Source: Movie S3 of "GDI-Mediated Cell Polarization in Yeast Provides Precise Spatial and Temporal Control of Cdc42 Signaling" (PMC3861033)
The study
The authors combine a reaction-diffusion model with live imaging of Saccharomyces cerevisiae to study how the GTPase Cdc42 and its partners become distributed in the cell through the pathway that depends on the GDI Rdi1 and does not need actin.

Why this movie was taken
To follow one polarity protein over time in a control cell without the actin-dependent pathway. Cells were arrested in G1 by cyclin depletion, then released with latrunculin B (400 µM), which disrupts actin. The single grey channel is Bem1-GFP, a Cdc42 effector that recruits the Cdc42 activator Cdc24; brighter means more Bem1. Oblique illumination, 100× objective; each frame is a maximum projection of 3 z planes 0.4 µm apart, background-subtracted, contrast-enhanced and smoothed. There is one panel, with one whole cell in the middle and parts of neighbours at the edges. Frames are 60 s apart, 20 frames; the time of the first frame after release is not given. No scale bar or clock; G1-arrested cells average about 3.95 µm in radius.

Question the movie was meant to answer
How does the distribution of Bem1-GFP in the cell change over time, if at all, when actin is disrupted?

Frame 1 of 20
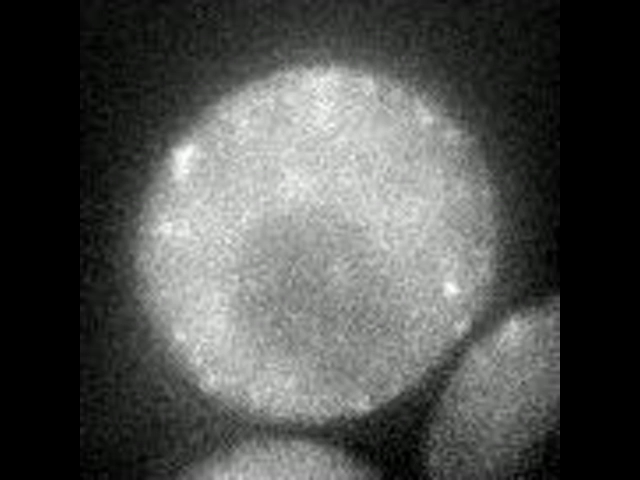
This is a single unbudded yeast cell that has to choose one site for its bud. The choice depends on Cdc42, a small GTPase that acts at the plasma membrane. Bem1 binds active Cdc42 and brings in Cdc24, the exchange factor that activates more Cdc42 nearby, so any small cluster tends to reinforce itself. Bem1 and Cdc24 are cytosolic and can bind a cluster directly. Lipid-anchored Cdc42 has two main proposed delivery routes: actin-guided vesicles, and Rdi1, which pulls Cdc42-GDP off the membrane and lets it diffuse through the cytosol to rebind elsewhere. Latrunculin B is meant to remove the first route, so the movie asks what reaction and diffusion do with Bem1 once cyclin returns and releases the cell from G1.

At this moment the cell has no dominant polarity site. Most Bem1-GFP is spread through the cytoplasm and is excluded from a large, round central-to-lower compartment, probably the vacuole. Against that pool, a compact cluster sits at the upper-left cortex. A smaller spot lies on nearly the opposite side, slightly inside the outline, so it could be on membrane above or below the cell's equator or not on the membrane at all. Fainter enrichments dot the edge. The two clear spots could be early, competing Bem1–Cdc24–Cdc42 clusters, but one frame cannot separate these from transient aggregates or noise raised by contrast enhancement. The outline is still round, with no bud.

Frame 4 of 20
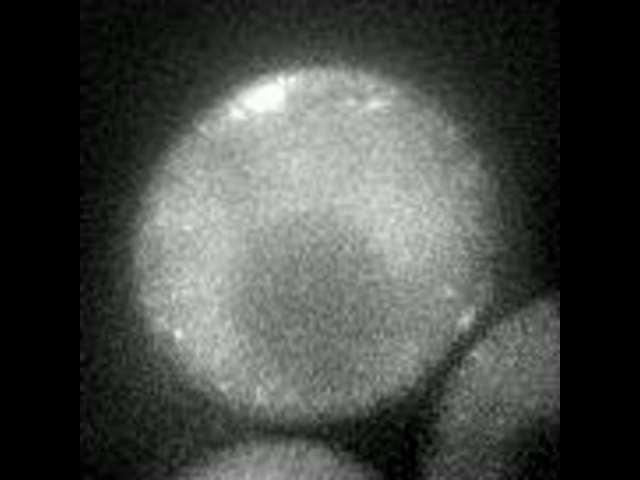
The cell has broken symmetry: Bem1 now occupies one dominant cortical patch, with the actin route disrupted. The first upper-left cluster persisted for about a minute, so it was not just noise. It then shrank as Bem1 spread in a thin, patchy arc along the neighbouring cortex toward the top of the cell. Within the next minute most of that arc gave way to a compact, much brighter patch about 2.5 µm along the membrane from the original cluster (if the cell is of average size), where little signal remains.

Such fast growth suits positive feedback, with Bem1–Cdc24 activating Cdc42, which captures more Bem1 from the cytosol. Whether the first cluster moved along the membrane or dissolved while a neighbour grew cannot be resolved at one frame per minute. The cytoplasm is slightly dimmer, but a neighbouring cell without a patch dims at least as much, so this is probably bleaching and not depletion of the Bem1 pool. Weak spots remain elsewhere on the cortex, so competition may not be over.

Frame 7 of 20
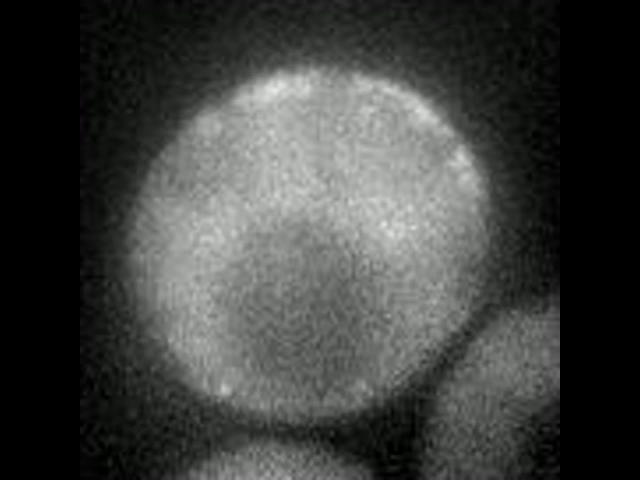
The cell has not kept its polarity site dominant: Bem1 is now shared between the weakened first patch and a new, broader domain on the upper-right cortex. Within a minute, the first patch loosened into a dimmer arc; it then refocused at almost exactly the same place, within about 0.1 µm, before fading again. Over the last minute, Bem1 built up along about 3.5 µm of cortex (if the cell is of average size), where only weak spots had been.

Refocusing on the same spot suggests that some active Cdc42 or Cdc24 stayed there to reseed positive feedback, but the repeated loss suggests an opposing process. Negative feedback is a candidate: in other yeast work early clusters vanish even without a rival, and latrunculin makes them assemble, dissolve and relocate more than usual [PMC4728132]. Released Bem1 probably feeds the rival domain through the cytosol. Actin-guided vesicles diluting the patch are an unlikely cause here. The thin imaged slab could miss a patch drifting out of it. The right-hand neighbour also formed a cluster that faded within about two minutes.

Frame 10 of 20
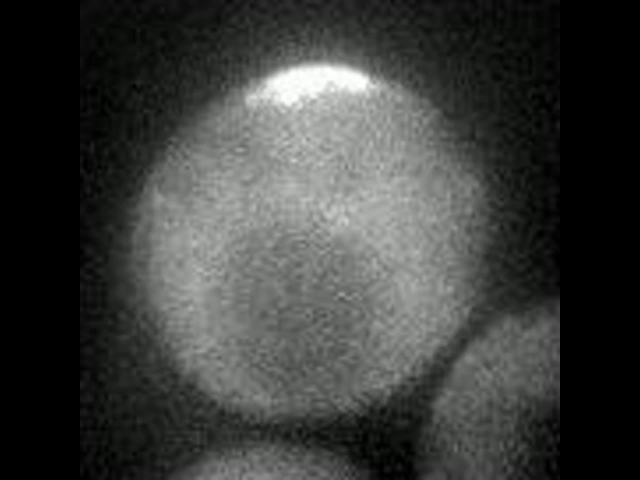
The cell has resolved the contest into a single strong Bem1 cap that contains the first patch and reaches toward its rival. Bem1 first joined the two domains into a patchy arc across the top of the cell, brightest at the first patch. Within the next minute the arc's central part brightened at least fourfold: the cap now covers the whole first patch, the former gap and perhaps the rival's near end, while the rest of the right-hand domain shrank to a faint remnant. By now that remnant and a small left-hand spot are gone, and the cap is about 3 µm wide if the cell is of average size.

This abrupt step fits positive feedback drawing on a shared cytosolic pool: the strongest Bem1–Cdc24–Cdc42 site captures more, and weaker sites starve. In other yeast work these proteins exchange within seconds and rival clusters resolve in 1–2 minutes [PMC4728132], close to the pace here. Rdi1 recycling could shift Cdc42 between sites without actin, and lateral merging along the membrane could also contribute. The cytoplasm shows no loss of Bem1 beyond the dimming shared with a neighbouring cell, so pool depletion is not seen. The cap's signal is saturated, so its growth is underestimated, and its inward thickness probably reflects a curved cap projected through several planes. No bud is visible, and the earlier losses mean this site may not last.

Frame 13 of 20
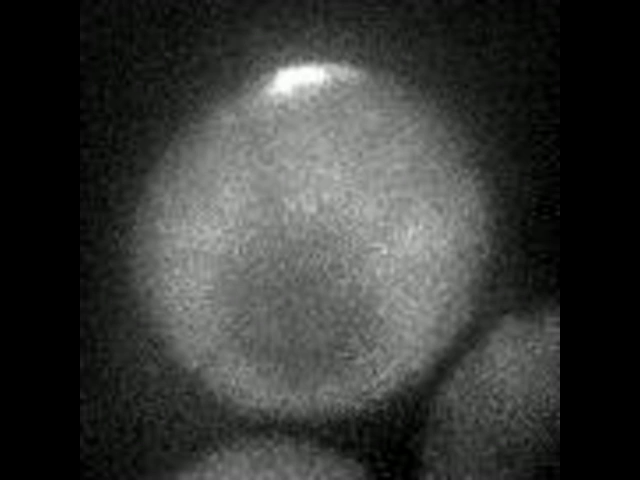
The cell is keeping its single polarity site but making it smaller, and this time no rival forms. The cap is still at full strength a minute after the last note, then loses Bem1 abruptly: its strongest signal falls from nearly 3 µm to about 2 µm of cortex within the next minute and to about 1.5 µm a minute later, if the cell is of average size. The loss is one-sided. Bem1 thins on the right side of the cap, leaving a dim tail, while the left edge barely moves and the core stays on the side nearer the first patch.

Positive feedback probably holds Bem1–Cdc24–Cdc42 at the core while the weaker flank loses Bem1 faster than it recaptures it. GAPs inactivating Cdc42, or negative feedback on Cdc24, could drive this trimming. Bleaching is too slow to explain it, since the cytoplasm dims only slightly over the same three minutes, and the core stays at least as bright relative to it.

The right-hand shoulder beside the cap has drawn in slightly, but the cap's outer edge has not advanced since the last note. No bud is evident, as is usual when actin is disrupted.

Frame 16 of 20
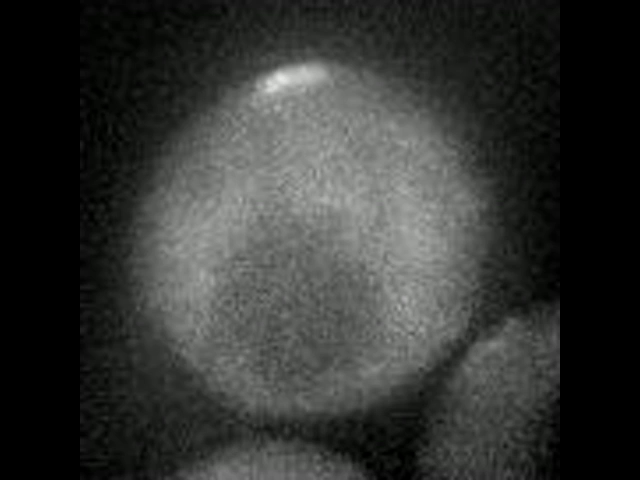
The cell still has a single polarity site, but the site is now losing Bem1 as well as shifting slightly. Over the first two minutes the bright core briefly splits into two lobes and rejoins. The dim right-hand tail disappears, while the left edge moves a few tenths of a micron toward the first cluster and then slips back, so the cap's centre shifts about 0.3 µm mainly because its right flank is lost. In the last minute the whole cap dims sharply, its right half most, to about a third of its signal above the cytoplasm, and its bright part shortens from about 1.7 to 1.2 µm if the cell is of average size.

The cytoplasm does not dim over that minute, so bleaching is unlikely. The cell's outline stays as sharp as before, which argues against a general focus shift, though the cap alone could have tilted or slipped out of the thin slab. Bem1 release is probably outpacing capture, as negative feedback on Cdc24 or increased GAP activity would predict. No rival has appeared to drain the cap, so competition is not the obvious cause. The cell tapers toward the cap, but no bud emerges. The right-hand neighbour shows a small cortical spot that appears and weakens within about a minute.

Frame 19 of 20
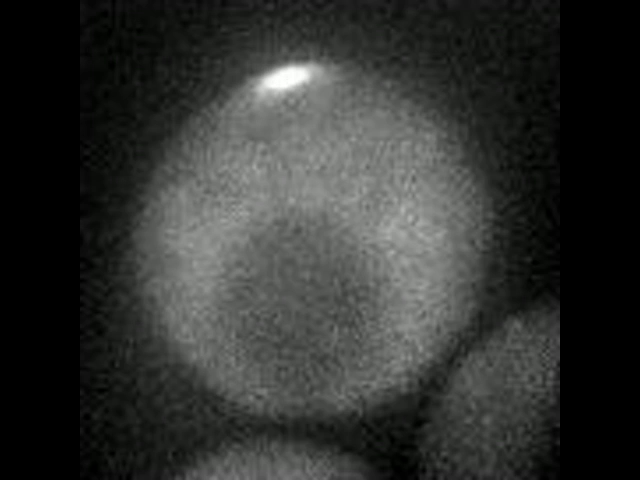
The cell has rebuilt its polarity site in place: the dimming I read as net loss of Bem1 was a passing dip. Recovery takes about three minutes. Bem1 first returns to the left half of the cap, then brightens in two joined lobes, and finally gathers into one saturated core about 1.2 µm long if the cell is of average size, leaving a faint right-hand tail.

Surviving Bem1–Cdc24–Cdc42 probably reseeded positive feedback from the cytosolic pool, which shows no clear matching drop. Dimming then recovery fits delayed negative feedback, which in other yeast work makes polarity clusters oscillate. One cycle cannot prove this, and the cap could have left and re-entered the thin imaged slab.

Unlike the earlier relocations, the site barely moves and no rival appears, so the cell's choice of site now looks more stable without actin. No bud emerges. The right-hand neighbour's small spot brightens again, then fades within a minute, never becoming a lasting site.

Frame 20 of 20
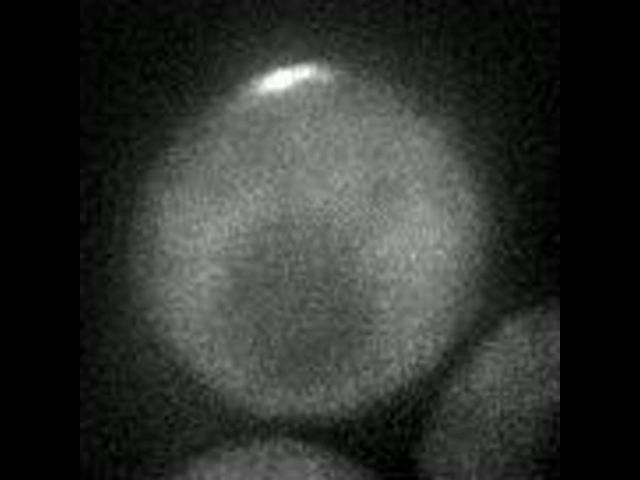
The cell ends the movie with the same single polarity site, now slightly relaxed along the membrane. Over the last minute, the compact Bem1 core thins and extends toward the right, to about 1.8 µm including its dim tail if the cell is of average size, while the strongest signal stays in the left half. This is within the cap's earlier minute-to-minute remodelling, so Bem1 is probably exchanging and redistributing between flanks rather than being lost. No rival or bud appears, and the cytoplasmic pool shows no clear change.

Across the movie, Bem1 went from scattered clusters, through competing domains, to one site kept for about ten minutes, and the cap has ended centred only about half a micron from the patch that first broke symmetry. If latrunculin removed actin as intended, which this movie does not show, this cell needed no actin to form or hold a Bem1 cap, although the cap fluctuates. That fits Bem1–Cdc24 feedback with cytosolic exchange, but Rdi1's role, and whether the fluctuations are true oscillations, cannot be tested from one cell's Bem1 signal.

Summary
A yeast cell picks a bud site by concentrating active Cdc42 on one part of its membrane. Bem1 binds active Cdc42 and recruits Cdc24, which activates more Cdc42, so clusters reinforce themselves while drawing on a shared cytosolic pool. With actin disrupted, Rdi1 is the best-known remaining route for recycling Cdc42, although an engineered Cdc42 that bypasses it can still polarise [PMC4383620].

Counting from the first frame, Bem1 was mostly cytoplasmic at 0 min, with small scattered clusters. By 3 min one bright patch dominated, but it weakened and refocused in place, and at 6 min Bem1 was shared between it and a broad domain on the upper-right cortex. These joined in a patchy arc, and by 8–9 min Bem1 had gathered into a single cap covering the first patch and the gap beside it. The cap peaked at about 10 min, then lost its right flank within two minutes. It dimmed at 15 min, recovered in place by 18 min and relaxed slightly at 19 min, ending about half a micron from the first patch. Competition for Bem1, with positive feedback and perhaps delayed negative feedback, probably explains this sequence. No bud emerged.

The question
Bem1-GFP changes from a mainly cytoplasmic distribution with scattered clusters (frame 1), through a transiently dominant patch (frame 4) and two competing domains (frame 7), to a single cortical cap (frames 9 and 10). The cap then stays near one place but varies in length and brightness (frames 11 to 20). For this cell, the movie clearly shows that Bem1 polarises and keeps one site for about ten minutes in latrunculin B. The paper's GFP-Cdc42 movie, from another latrunculin-treated control cell, also ends with one lasting cap, but there the cap grows where it first appears, with no clear rival. The movie answers the wider question only partly: actin loss is not shown, saturation hides the cap's true brightness, steady bleaching affects this cell and a neighbour alike, and frames a minute apart cannot separate cap movement from local loss and regrowth.

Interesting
First, the cap grew over the first patch and toward its rival, then trimmed back almost to the first patch's position (frames 7 to 16). The early site may have kept a memory through residual active Cdc42, or a fixed landmark may favour that cortex; the domains may have merged laterally or exchanged Bem1 through the cytosol. I am confident of the sequence, not the mechanism. Faster full-volume imaging, with photobleaching or photoactivation of one domain and a landmark mutant, could separate these.

Second, the cap dimmed to about a third of its signal and recovered in place without a visible rival (frames 15 to 19). This could reflect delayed negative feedback, since in budding yeast actin disruption makes the patch flicker and prolongs its natural oscillations [PMC4383620]. My confidence is moderate to low: the cell outline stayed sharp, but the cap alone could have slipped out of the imaged slab. Full z-stacks of many cells, with a Cdc42 activity reporter and Cdc24 mutants resistant to inhibitory phosphorylation, would test it.

Third, the outline became slightly tapered toward the cap as the cap reached full strength (frames 9 to 12), with the right-hand shoulder drawn in by roughly 0.2–0.4 µm, and it stayed so although no bud emerged. The polarity site may locally alter the wall or membrane without actin; yeast leaving quiescence can begin polarised growth without F-actin [PMC2440520]. Confidence is low, since cap glare, a softer cell edge, rotation or focus could contribute. Membrane and wall markers in three dimensions, compared with cells lacking a cap, would test it.

